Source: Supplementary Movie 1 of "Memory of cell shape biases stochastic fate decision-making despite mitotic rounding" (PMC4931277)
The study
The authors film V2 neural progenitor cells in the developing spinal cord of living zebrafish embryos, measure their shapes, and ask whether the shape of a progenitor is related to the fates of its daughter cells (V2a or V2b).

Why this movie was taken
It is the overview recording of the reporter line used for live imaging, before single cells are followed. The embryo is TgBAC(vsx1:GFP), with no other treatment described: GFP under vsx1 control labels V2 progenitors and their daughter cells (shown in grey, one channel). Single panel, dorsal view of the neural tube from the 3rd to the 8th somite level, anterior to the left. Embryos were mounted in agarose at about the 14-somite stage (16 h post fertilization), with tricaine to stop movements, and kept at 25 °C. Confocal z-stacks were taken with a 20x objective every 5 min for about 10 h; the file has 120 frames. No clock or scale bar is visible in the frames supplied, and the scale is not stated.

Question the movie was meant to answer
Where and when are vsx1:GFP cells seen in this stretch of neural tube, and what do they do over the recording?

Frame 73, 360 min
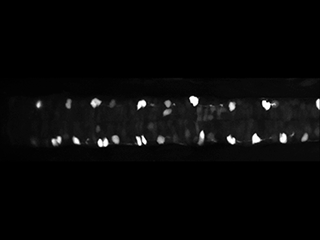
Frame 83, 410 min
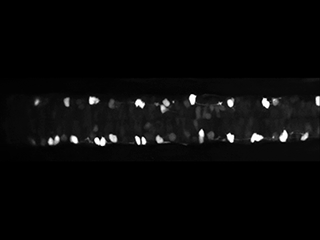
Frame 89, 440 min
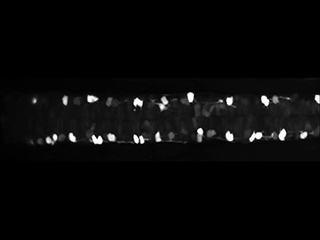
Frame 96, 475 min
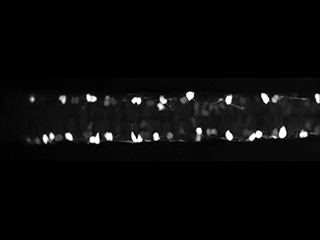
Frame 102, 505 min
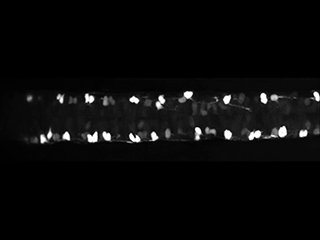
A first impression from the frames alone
Axon tips of older V2 pairs dwell on newly labelled V2 cells before going on. Frames: a faint cell appears behind the bright pair at about 305 min. By 340 min a short bright process from that pair reaches it, branches over it through 355-390 min, and only at about 410-425 min does a process appear beyond it and lengthen quickly backward. On the other side, a strand from the triangular pair reaches a faint cell at about 390-410 min. A bright thickened segment then stays against that cell's lateral side from about 440 to 595 min while the strand beyond stays thin. The star-shaped tip at mid-length also halts at the next V2 pair. Inference: newly appearing V2 cells may act as pause or contact sites for the axons of earlier V2 neurons, so axon-to-progenitor contact could carry guidance or Delta-Notch signals in addition to contact between sisters. The contacted cell on the first side later becomes very bright, whereas the opposite one stays grey, so contact does not simply predict brightening. The notes describe pausing at pairs but not these two long dwells on faint cells.

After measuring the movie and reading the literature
Nerve-fibre tips linger beside some newly lit cells
In a living zebrafish spinal cord, one young nerve process lies over a faint neighbouring cell for about 70 minutes before a process appears beyond it, but of five such meetings only one was a clear long stop, and another process waited about as long near its own cell body with no such neighbour seen touching it.

The tests that would settle this cannot be run: the file has no depth, no single-axon label, no Notch reporter and no mark on unlabelled cells. What follows is five meetings in one embryo.

V2 neurons in the zebrafish cord send axons tailward on their own side (PMC9799969). The first reader proposed that early axon tips stop on later V2 cells and may signal to them.

One long stop is seen. On the upper side, a bright process from a divided pair reaches a faint cell at about 335 min. Its front hardly moves until 400 min, while bright branched material shifts over the cell. At 400-405 min the neck to the pair dims from 122 to 41 and a process appears beyond, growing at about 0.55 px/min. It may be the same growth cone moving on, or a process of the faint cell, which sends another after 480 min.

The other four meetings are mixed. The distal process passes a second faint cell without slowing. At a third, at x 307, its bright tip sits for 15-20 min at 485-500 min before going to the next bright pair; that favours the first reader. A headward process at the cord edge passes over the first faint cell without a stop, though it may be another neuron type at another depth. On the lower side a bright segment lies beside a faint cell from 440 min, but other strands join it and a tip leaves beyond the next cell at about 565 min, so a single waiting tip is not shown.

Two further processes bear on the cause. The process of the pair at x 232 stays within a few pixels for about 65 min before extending, with no faint cell seen touching it. A slow start near the axon's own soma is therefore enough for the long stop. The mid-length tip stalls for about 160 min beside a bright pair and above old grey cells, so stalling is not confined to newly lit cells, though I cannot call it free of labelled cells. Somata lie near 37-83% of positions, so coincidence is common.

Nothing shows Delta-Notch signalling. The first faint cell was brightening before it was touched, and the authors mark it as a divided pair by 600 min.

The source shows these axons in Supp Fig 1d without discussing them. The nearest known idea is Delta-bearing basal protrusions that retract before axons form (PMC6584357). I judge this ordinary axon growth among neighbours; slowing at V2 somata remains possible but unproven.

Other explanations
1. The distal process at upper cell 1 belongs to that cell, so no tip 'goes on'. FOR: the neck nearly vanishes as it appears; it is rooted on the cell's far face with two prongs at 425-445 min; the cell certainly sends a later process. AGAINST: bright branched material crosses the soma at 350-400 min just before; a weak neck (about 40-50 against 20-24 before contact) remains to about 480 min. About 0.3 (can hold together with the best explanation).
2. Projection overlap at different depths. Nothing in the file can exclude it; the lower segment lies on the lateral, tract side of its cell. About 0.4 for no membrane contact in at least one case.
3. Lower dwell is several axons bundling beside the large cell. FOR: checks. AGAINST: the spots at 405-435 min may be one tip. About 0.7.
4. Transient Delta-bearing basal protrusions (PMC6584357). AGAINST: those retract before mitosis and axon formation; this pair had divided and the process persists. About 0.1.
5. V2 somata slow passing tips through contact. FOR: 2 of 5 meetings with a stop, and lingering at bright pairs. AGAINST: 2 of 5 without a stop, 1 unresolved; no count at unlabelled cells is possible in this one-channel movie. About 0.2 as a general slowing.
6. Newly lit cells specifically act as pause and Delta-Notch sites. About 0.08: no Notch readout, the upper cell was brightening before contact, and progenitor state is not shown.

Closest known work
Nearest: PMC6584357 (passages read): same cord, Vsx1 progenitors and neurons; long Delta-positive basal protrusions linked to Notch activity in nearby cells, overlapping between neighbours, retracted before axon formation. Left as new: whether AXON tips of V2 neurons slow at later V2 cells; not established here.
PMC7550624 (passages read): review of the protrusion idea, leaves axons aside.
PMC5356445 (passages read): vsx1:GFP live imaging; sister axons grow close together and are hard to tell apart; no pause data in the passages read.
PMC9799969 (passages read): sister V2a/V2b axons ipsilateral and along similar paths; larval circuits.
PMC2278142 (abstract only): in vivo growth-cone dynamics in another zebrafish nucleus, with axon-axon interactions. PMC8248161 (abstract only): live growth cones at choice points.
The searches found no paper reporting V2 tips dwelling on newly labelled V2 cells; coverage is limited to open papers.

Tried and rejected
My first count had the mid-length tip as a stall away from labelled cells for over four hours. A wider search shows 325-485 min at x 219-223, above old grey cells; the earlier value came from a window that forced the answer. The spot-to-soma distance in a check is unreliable because the tip itself can count as a soma. Contact causing brightening: not needed, as upper cell 1 was rising before contact and the pair at x 232 rose from 49 to 226 over frames 42-78 before a process was seen to touch it in the frames viewed. Automated tracking of the contacted cells jumped to bright neighbours and was not used; intensities come from a fixed window beside the pair, which at 335-400 min includes the overlying process. The front of the pair-232 process after 510 min is the edge of the next soma and was not used. Tests that could not be run: depth, single-axon label, Notch reporter, tips at unlabelled cells, ablation.

